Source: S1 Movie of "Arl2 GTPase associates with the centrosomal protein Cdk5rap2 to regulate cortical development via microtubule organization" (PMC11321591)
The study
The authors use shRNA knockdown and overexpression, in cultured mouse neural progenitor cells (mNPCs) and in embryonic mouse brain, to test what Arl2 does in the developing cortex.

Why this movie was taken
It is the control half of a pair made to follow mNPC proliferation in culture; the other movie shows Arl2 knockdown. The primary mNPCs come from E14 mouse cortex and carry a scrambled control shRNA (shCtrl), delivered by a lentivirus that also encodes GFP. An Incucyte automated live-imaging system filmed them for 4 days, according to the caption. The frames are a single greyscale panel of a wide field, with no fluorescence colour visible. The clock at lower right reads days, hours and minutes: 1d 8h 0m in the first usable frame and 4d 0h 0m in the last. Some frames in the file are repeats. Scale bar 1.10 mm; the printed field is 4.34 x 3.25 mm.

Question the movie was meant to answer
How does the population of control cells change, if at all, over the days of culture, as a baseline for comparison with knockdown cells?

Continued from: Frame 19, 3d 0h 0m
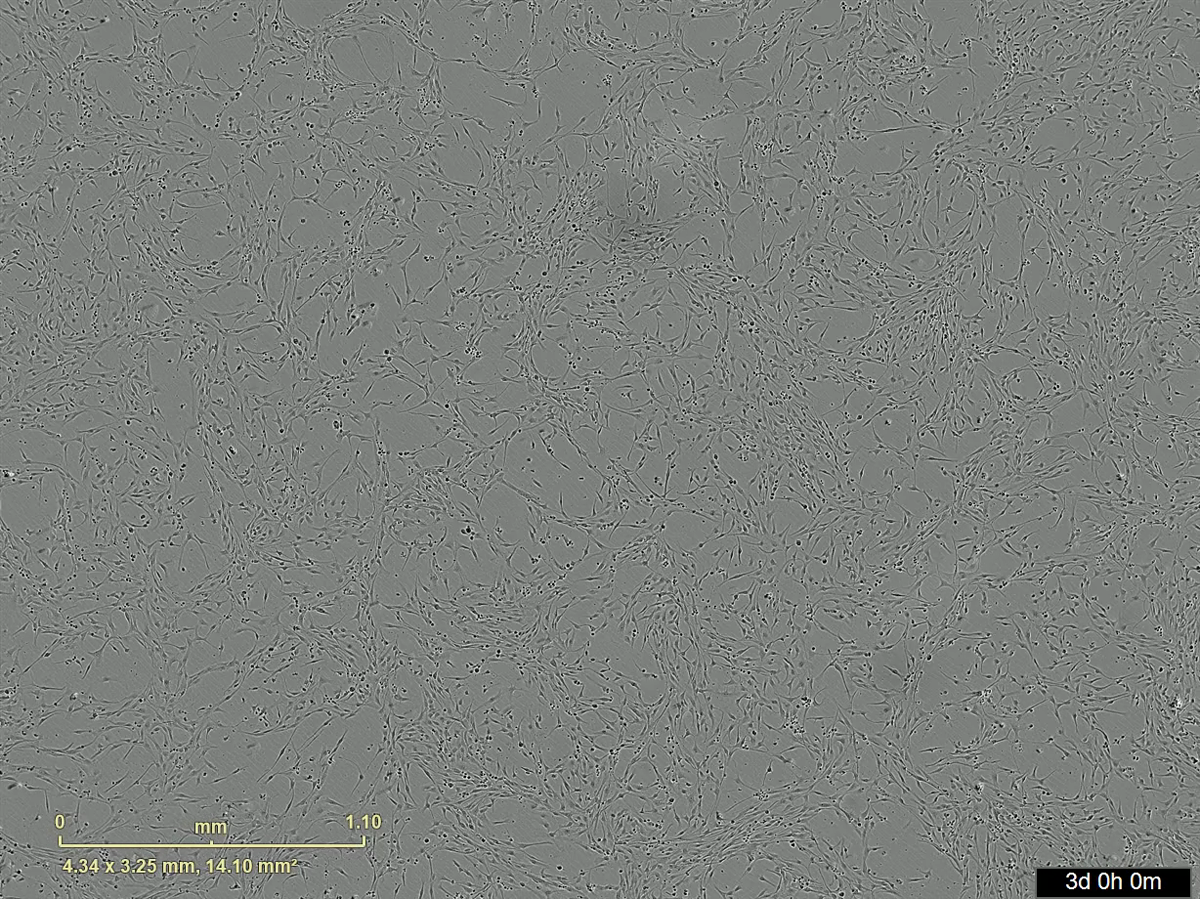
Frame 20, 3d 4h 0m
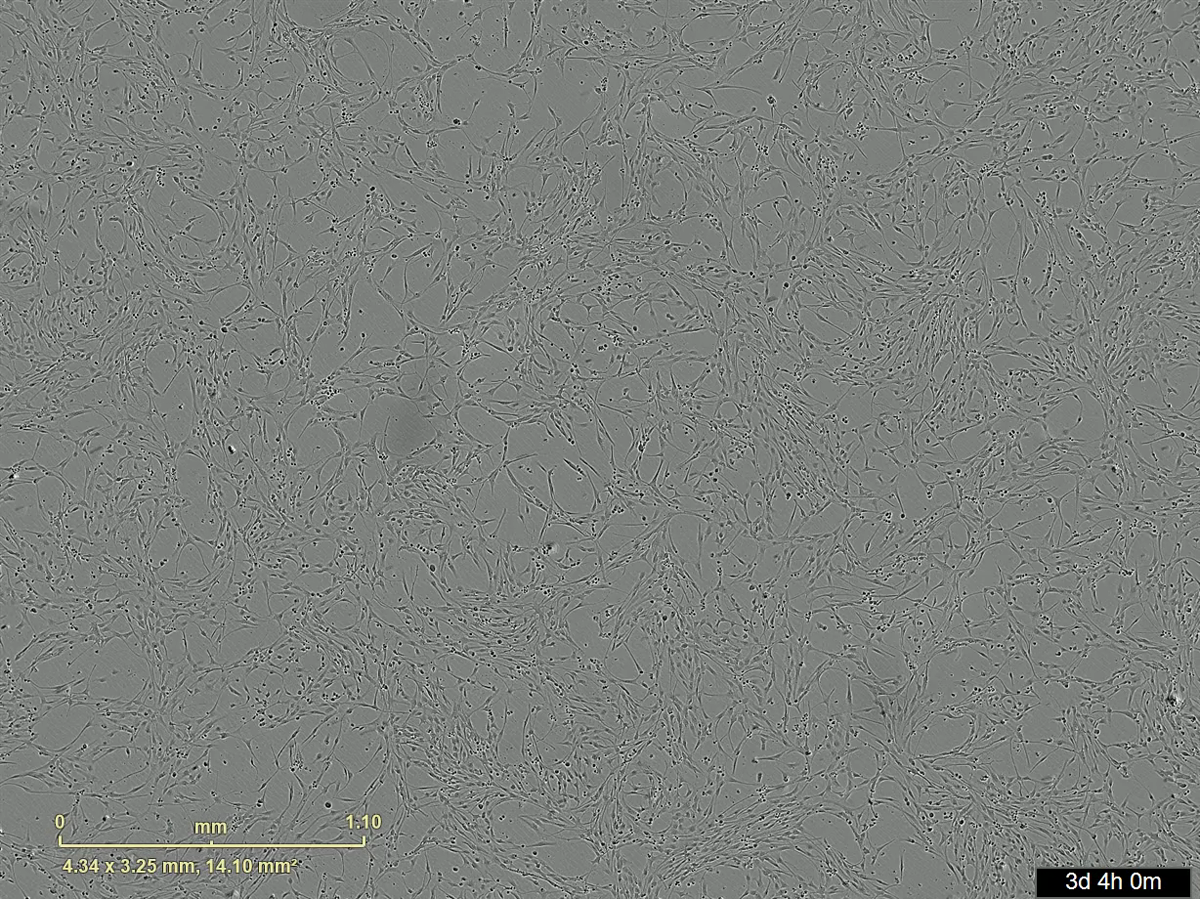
The progenitors have begun to stretch out again, and the network is becoming more connected. Some of the short, compact cells of four hours ago have given way to longer spindles with extended processes, although they remain shorter than the spindles of day 2 and compact cells persist in places. The cells overlap in bands and arc around rounded bare patches, with the central band now joining neighbouring strands more continuously. Daughter cells re-extending processes after mitosis would look like this, but so would undivided cells recovering from a brief retraction.

The number of cell bodies roughly holds while the cells lengthen, so most of the gain at day 3 was not a passing effect of compact shape. No further jump follows within these four hours. Dark round cells are only slightly fewer, too small a change to mark the end of a mitotic wave. Clusters of small round bodies persist, so some loss probably continues.

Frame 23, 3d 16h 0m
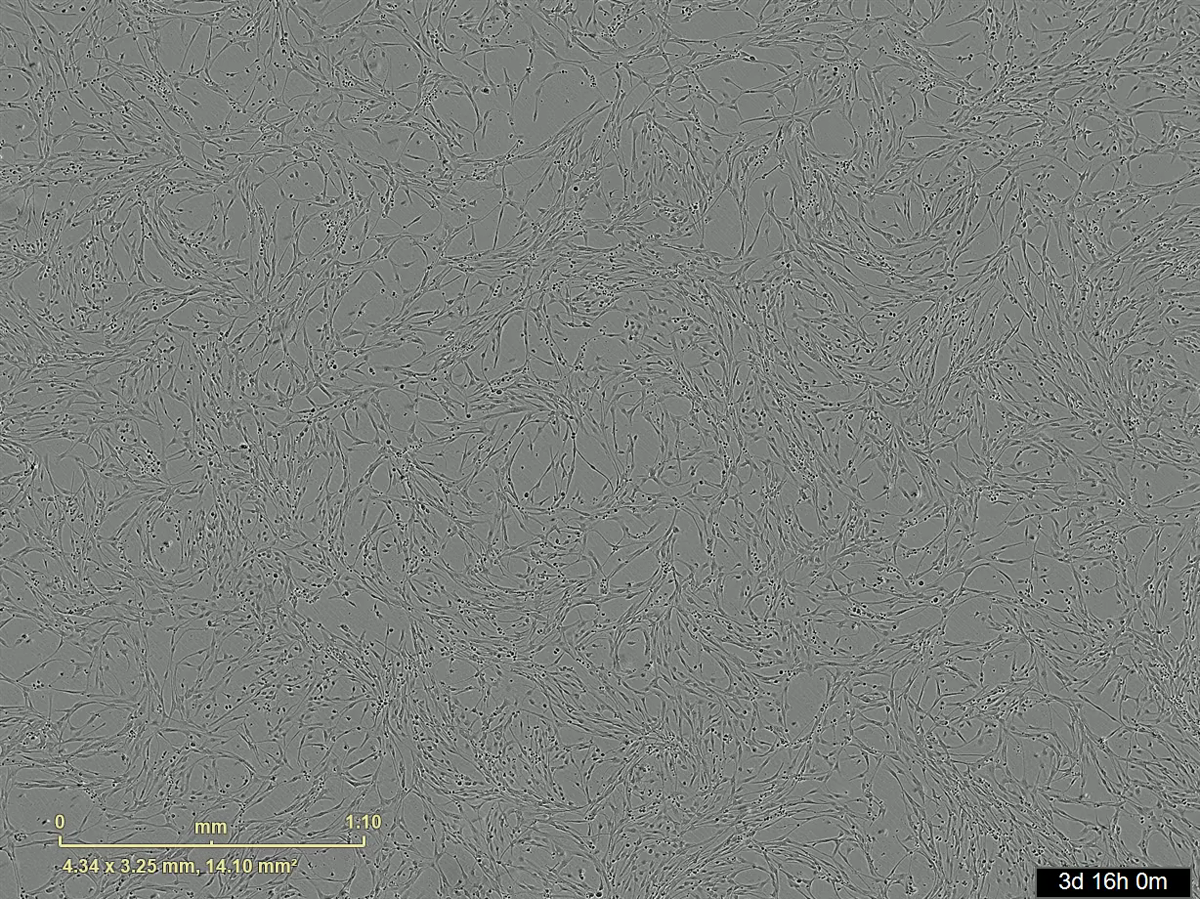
The progenitors are merging their separate strands into broad streams of parallel cells, and the population keeps rising, by roughly a tenth or more in these twelve hours. Cells lie side by side in bands many cells wide, which sweep around the remaining bare patches and meet in fan-like junctions. Several open areas have been crossed or narrowed by cells, and bare ground has about halved, yet the bands beside it have not thinned, so redistribution alone is a poor explanation.

Twelve hours is enough for part of an unsynchronised population to divide, so gradual accumulation explains this interval without a synchronised wave. Neighbours now share an orientation over longer distances than at 3d 4h. Alignment probably follows from crowding: densely grown neural progenitors in other cultures align along their long axes without distinguishing head from tail, and keep crawling back and forth (PMC11923915). Round bodies remain scattered through the streams, so some loss probably continues alongside division.

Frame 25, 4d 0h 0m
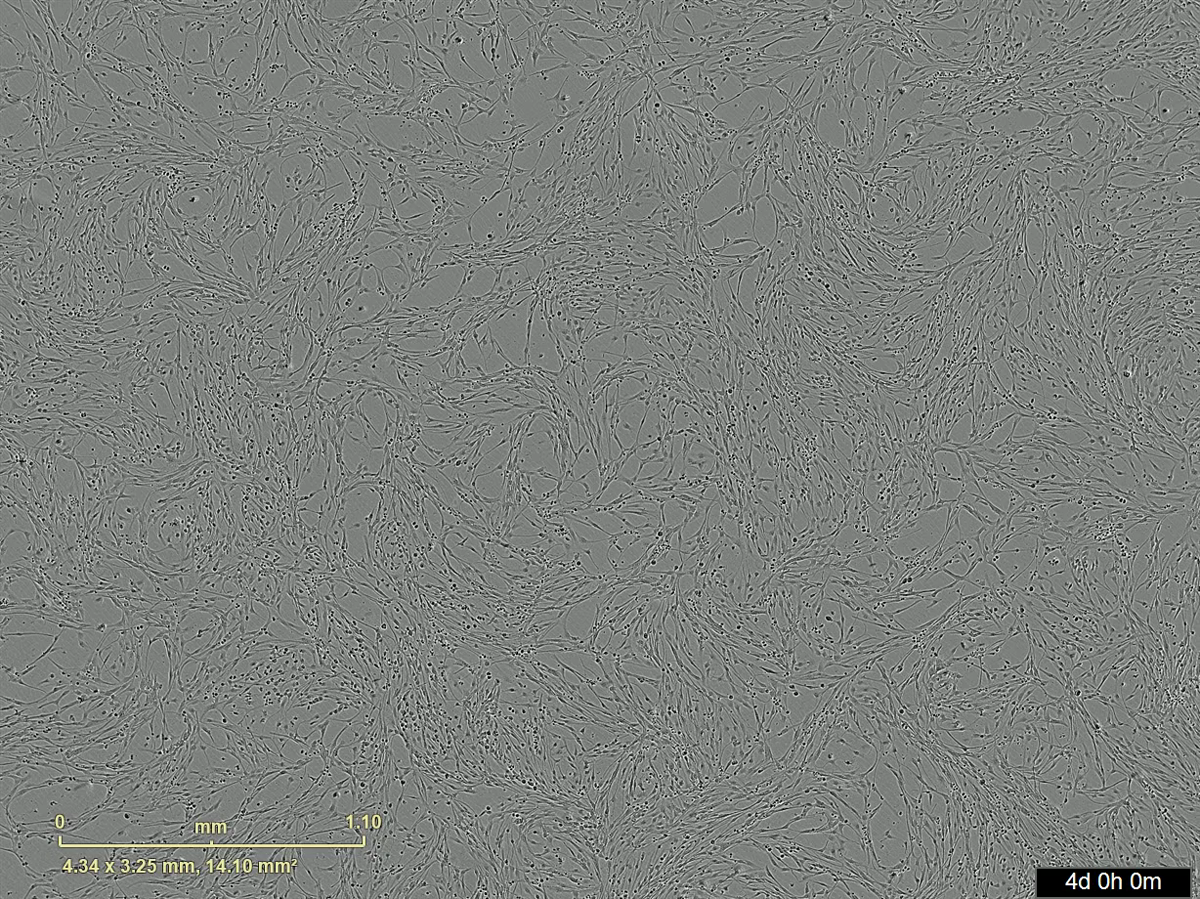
The progenitors keep adding to the population while packing into broad, curving streams. Cell bodies rise by roughly another tenth in eight hours, probably an underestimate now that they overlap. Slender, closely spaced cells fill much of the ground between streams. Although a few gaps have opened or been redrawn, crowding has risen in most regions, which local migration alone would not readily explain.

Two large streams converge along much the same course throughout these eight hours while the cells within them shift. Across the field, local cell orientation is kept better over eight hours now than it was on day 2, so streams many cells wide are steadier than the early cables, probably because crowded neighbours limit turning.

Bare patches remain, so the culture is not confluent, and the cells are still mostly spindle-shaped. Round bodies persist, some probably dead and some possibly mitotic. As a baseline, these control cells stay motile and gain cells faster than they lose them, slowly through day 2 and more visibly from day 3. The effect of Arl2 has to be read against the knockdown movie.

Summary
Cortical progenitors in adherent culture crawl on slender processes, align with neighbours they meet, and expand when divisions outnumber losses. At 1d 8h these control cells were sparse, mostly bipolar spindles in a loose network. Through day 2 they migrated and gathered into cables around bare substrate while their number rose slowly. Individual cells shifted within hours, and even persistent cables eventually opened, so their contacts are probably weak and brief. Around 2d 20h the cells loosened into broader bands, a change shared by the knockdown culture. They were most compact and clearly more numerous at 3d 0h, then partly lengthened by 3d 4h without losing that gain. From 3d 4h to 4d 0h they filled much of the open ground and packed into wide, curving streams that held their course better than the early cables. Net division is the likeliest cause, because crowding rose in most regions without others emptying. Round bodies persisted throughout, so some death probably continued beside division.

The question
The control population increases. Rough counts of cell bodies rise two- to three-fold between 1d 8h and 4d 0h, giving a net doubling time of about 40 to 60 hours. That is much slower than the roughly 17-hour cycle measured in E14.5 cortex (PMC9239684), so cycling is slower, partial or offset by death. Growth is slow but present by 2d 4h, clear by 2d 16h, and steps up most visibly around 3d 0h; at 4d 0h the culture is still not confluent. The counts are approximate: overlapping cells, round bodies and changing contrast all affect them, no division was followed, and deaths cannot be separated from mitoses. The matched Arl2-knockdown movie starts at similar density, but by the same kind of count it stays about level through day 2 and is lower by day 4, with wide bare areas. The pair therefore fits a need for Arl2 in expansion or survival, but one field of each cannot say which, or give statistics.

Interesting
1. The cells pass from narrow, short-lived cables to broad parallel streams as density rises; local orientation is kept better over eight hours late in the movie than on day 2. The knockdown culture, which stays sparse, shows no such rise. Crowding may override neighbour-to-neighbour adhesion and impose shared alignment. I am confident of the pattern, less so of the cause. Plating at several densities, blocking division, and perturbing N-cadherin would separate these influences.

2. The cells change shape between 2d 20h and 3d 4h, broadening, compacting, then partly elongating. The knockdown culture also changed at 2d 20h, and both did so at about 1d 4h, which points to a shared event such as feeding or handling, perhaps with a focus change. I am fairly confident the cause is shared, not of its identity. Feeding logs and a repeat without medium change would test it; phospho-histone H3 staining would show whether a burst of mitosis follows.

3. Growth is continuous but slow, while round bodies persist and become more numerous as the culture fills. A long cycle, a small cycling fraction, or death after plating or infection could each explain it. I am fairly sure of the slow rate, unsure why. Uninfected controls, EdU pulses, cleaved caspase-3 staining, and single-cell tracking would distinguish these.

